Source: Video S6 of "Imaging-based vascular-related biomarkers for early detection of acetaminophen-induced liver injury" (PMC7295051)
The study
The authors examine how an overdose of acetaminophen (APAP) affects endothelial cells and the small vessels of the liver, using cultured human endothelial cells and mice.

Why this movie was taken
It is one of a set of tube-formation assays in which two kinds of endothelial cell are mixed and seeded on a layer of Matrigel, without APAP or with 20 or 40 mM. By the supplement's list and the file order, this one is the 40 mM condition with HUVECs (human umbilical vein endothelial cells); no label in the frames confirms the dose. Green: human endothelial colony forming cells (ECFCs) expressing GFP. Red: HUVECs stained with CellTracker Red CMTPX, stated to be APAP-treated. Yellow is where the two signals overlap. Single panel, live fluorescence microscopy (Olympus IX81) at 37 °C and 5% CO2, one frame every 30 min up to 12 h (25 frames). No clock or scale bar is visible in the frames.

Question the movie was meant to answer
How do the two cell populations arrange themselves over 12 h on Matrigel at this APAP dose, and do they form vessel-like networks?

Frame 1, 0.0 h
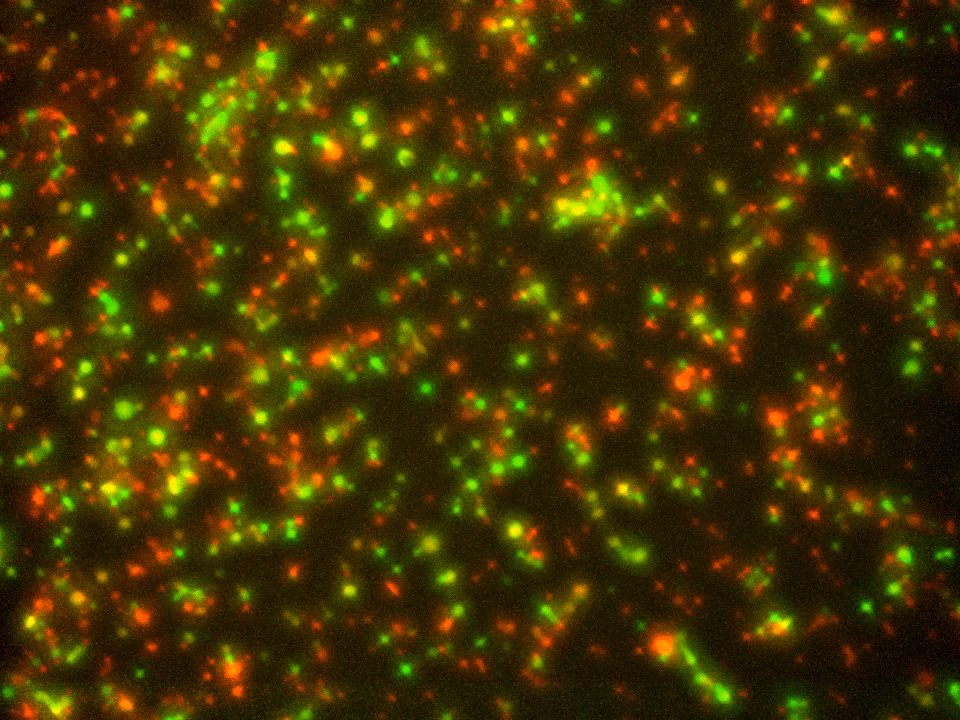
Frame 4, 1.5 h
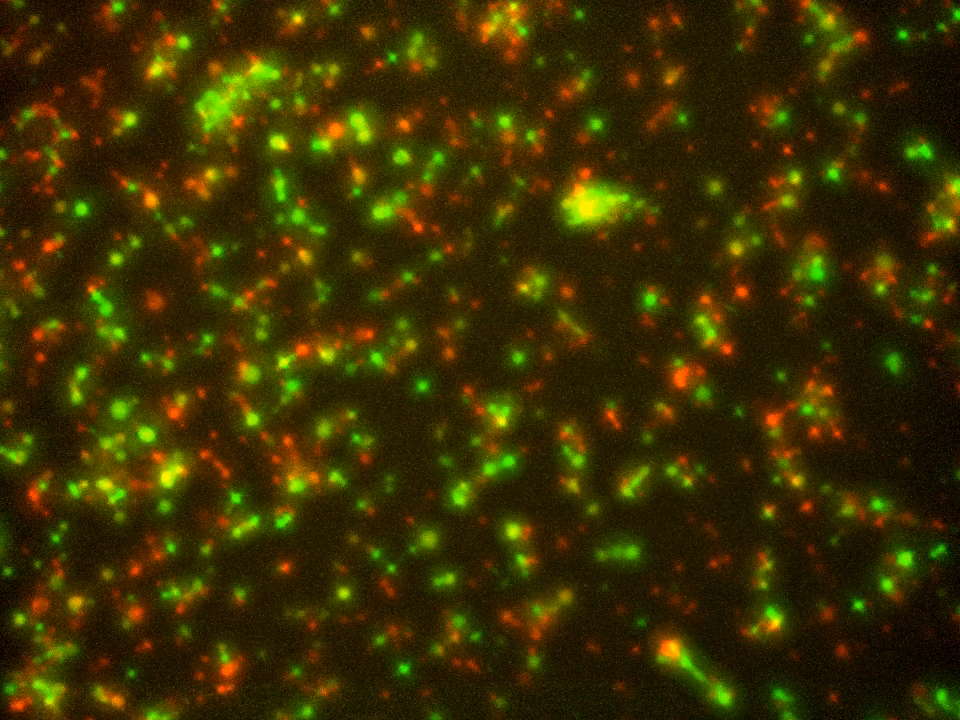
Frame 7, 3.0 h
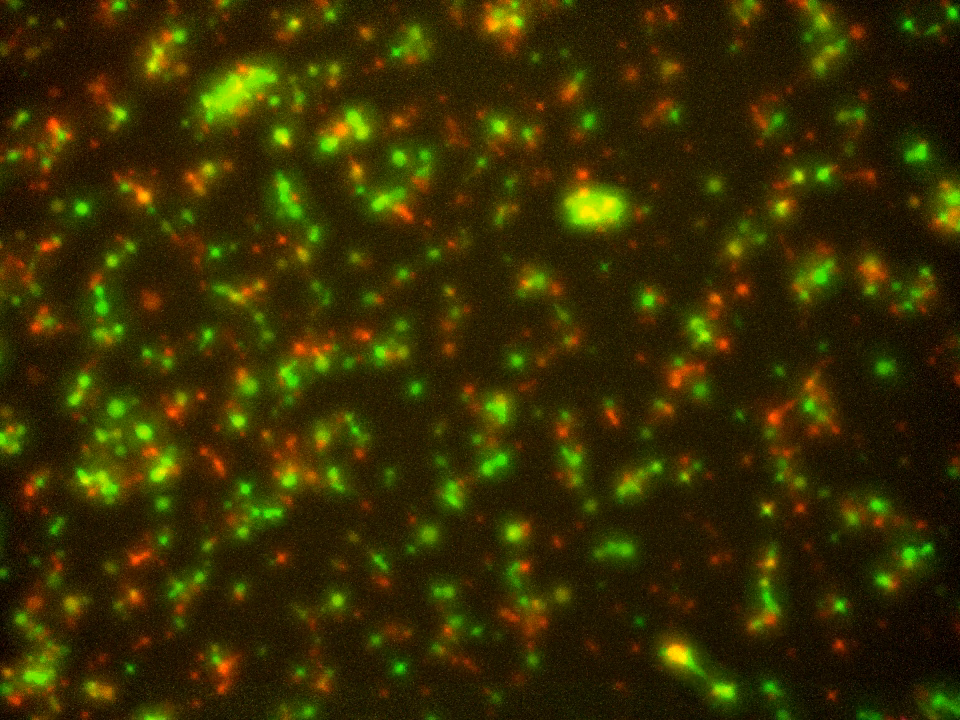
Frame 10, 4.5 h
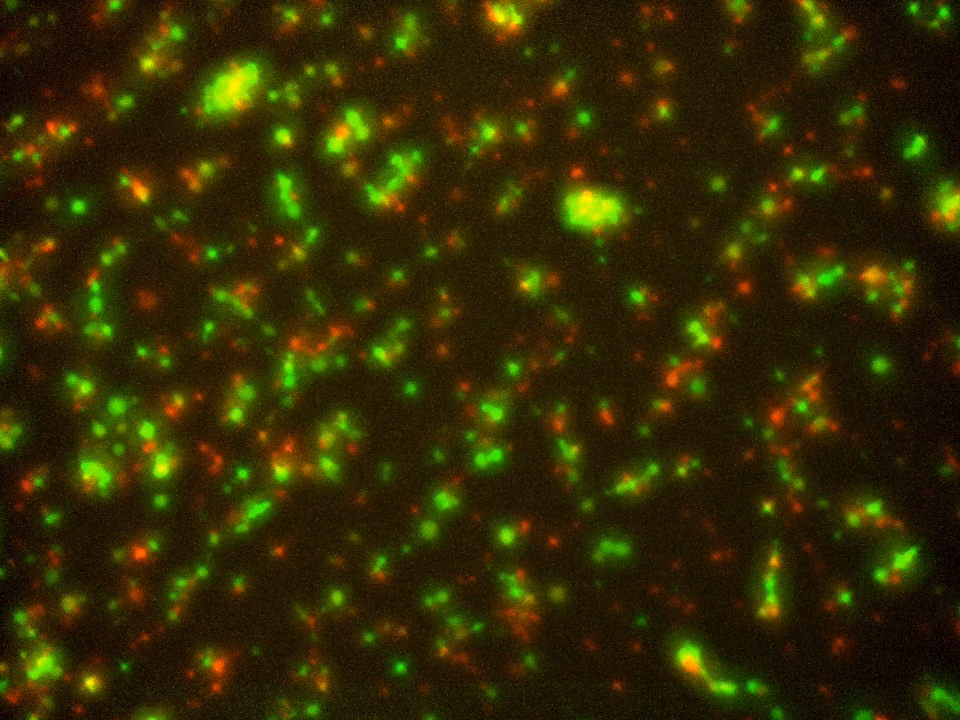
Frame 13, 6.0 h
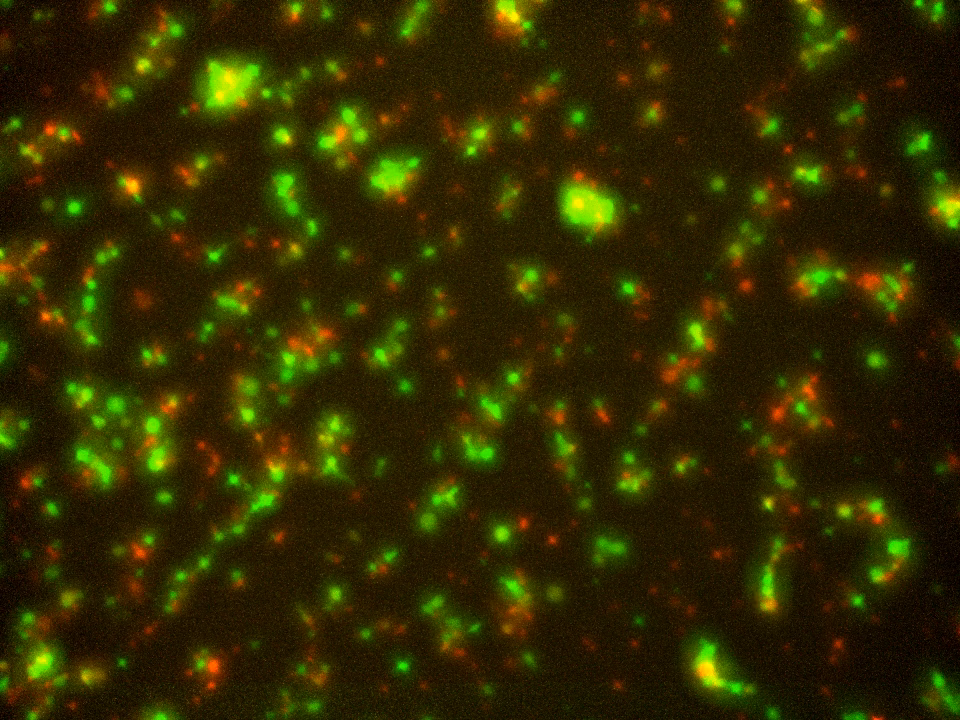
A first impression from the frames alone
Faint early proto-network of thin processes that later retracts. Frames: by about 1-3 h an ECFC with adjoining HUVECs takes on a Y-like, branched shape with thin arms. A faint thin HUVEC strand runs toward it from the HUVEC-rich clump, and another thin ECFC lies nearby. From about 3.5 h these elements shorten or fragment, and by 8 h the Y is a compact mixed clump. Established: spreading and process extension normally come before cord formation on Matrigel. Inference: some cells may have spread early and then lost that state, so the failure would lie in maintaining extension rather than in never starting. The notes mention early processes but not this branched structure or its loss. Delayed drug injury, weak gel anchorage or low density could each cause it.

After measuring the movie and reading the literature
Small cell chain briefly forms, then clumps together
At one spot in a drug-treated vessel-forming assay, separate cells link into a Y-shaped chain at about 1.5-3.5 hours and most of it pulls into a clump by about 6.5-8 hours; the cause is untested, and the field as a whole shows no early rise in elongated structures.

Untested first. Why the cells clump, and whether APAP matters, cannot be tested here: one well per condition, unequal density, no actin, membrane or viability label. Repeats in other movies were judged by eye.

What is seen. One Y-shaped group in the left third is real. It is assembled at 1.5-3.5 h, compacts from about 4 h and is a mixed clump by 6.5-8 h. Its long axis falls from 90 to 45 px and solidity rises from 0.51 to 0.94. Drift after the first interval is at most 0.3 px per frame.

What it is made of. Its arms hold five separate green bodies already present in frame 1; the two main ones move from 36 to 12 px apart. Their gap shows no bridge in frame 3 (58 vs 58 expected from blur) and a join by frame 5 (115 vs 83). The lower arm carries a faint real link (79 vs 55 in frame 4), and its outer link is gone by frames 10-12. The red strand is a row of spots present from the start.

Evidence against plain aggregation. The lower-arm link is real; one body moves away (15 to 35 px); the bright core lengthens until frame 10; and elongated length inside the Y box peaks at frames 5-7. A lower-left cord forms at about 4-8 h and breaks after 8 h.

Failure to start or to maintain? Field-wide elongated green length does not rise early: mean 1151 px in frames 1-9, then 829 px in frames 15-25. First-to-last falls occur in 5 of 6 movies; S6's is the largest (40%, against 37, 33, 27 and 19%), and only S1 ends higher. The measure is noisy (976 then 679 px in the last two frames). So loss of connections is seen, but the data do not separate poor formation from poor stability. Chains condense by eye in 2 of 2 close views, S5 and S4.

Controls. By eye, 6 of 6 figure panels, plus the text's citations, suggest that S2 is the HUVEC control and S4 is SK-HEP-1 at 40 mM, contrary to the supplement list. The 40 mM panel captioned 12 h resembles 5.5-6 h of this movie.

Context. The paper reports endpoint failure only. Early formation then loss on Matrigel is known without APAP (PMC3013101).

Verdict. A real, ordinary local event, n = 1; aggregation is the likeliest reading (about 60%). The probable mislabelling of the videos is the more useful by-product.

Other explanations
1) Cells spread early and then lose extension, so failure is partly in maintenance (about 20%). For: the local Y-box peak at f5-7; lost outer link; the lower-left cord that breaks; S6 elongated length averages 1151 px over f1-9 and 829 px over f15-25, a 28% fall, and its first-to-last fall (1130 to 679, 40%) is the largest of the six movies. Against: no field-wide rise from f1, left third flat to f9 (418-568 px); first-to-last falls also occur in S5 (37%), S3 (33%), S4 (27%, after a rise to 938 at f15) and S2 (19%); only S1 ends higher. The measure is noisy (976 px at f24, 679 at f25; 987 at f22), so ranking movies by one frame is weak. It accepts touching beads up to 14 px apart.
2) Delayed APAP injury with rounding (about 8%, may coexist). For: the paper reports HUVEC viability 57% after 6 h at 20 mM. Not testable here: no death marker.
3) Low or patchy cell density, or weak anchorage (about 7% alone; may contribute). One well per condition; not testable.
4) Chance row, drift or focus (about 5%). Against: bridge excess, convergence, sub-pixel drift.

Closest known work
Nearest, opened: PMC3013101. HUVECs on Matrigel in time-lapse: tubes form at 0-4 h, stabilise at 4-8 h, then degrade and detach at 8-24 h; cortisol's effect is discussed as reduced contact formation rather than faster degradation. Same: early links, later loss, and the formation-versus-maintenance question. Differs: one cell type, no APAP, true tubes. Left as new: only the unreplicated description of one Y in an APAP-treated mixed culture.
PMC9600603 opened, no matching passage. Not opened, seen only as search hits: PMC6327038 (cell force and network assembly) and PMC2528254 (model of network formation). One search for APAP and endothelial tube formation gave no APAP paper among its hits; that is a limited search.

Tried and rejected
A Hessian ridge skeleton was rejected: highest at frame 1 in all 6 movies because it counts bead halos. A first elongated filter was rejected: it accepted random beads. The stricter filter rejects bead spacing of 16 px, finds a line 15 grey levels high, misses one of 10, and still accepts beads spaced 8-14 px; random beads give 0-129 px. It could therefore miss the faintest processes. The six-movie run in a check returned no numbers and was repeated on 5 frames, green only; red process length was not measured. All 40 calls are used, so tracking of the S4 and S5 events, close views of S1-S3 and registration of the figure panels were not run.

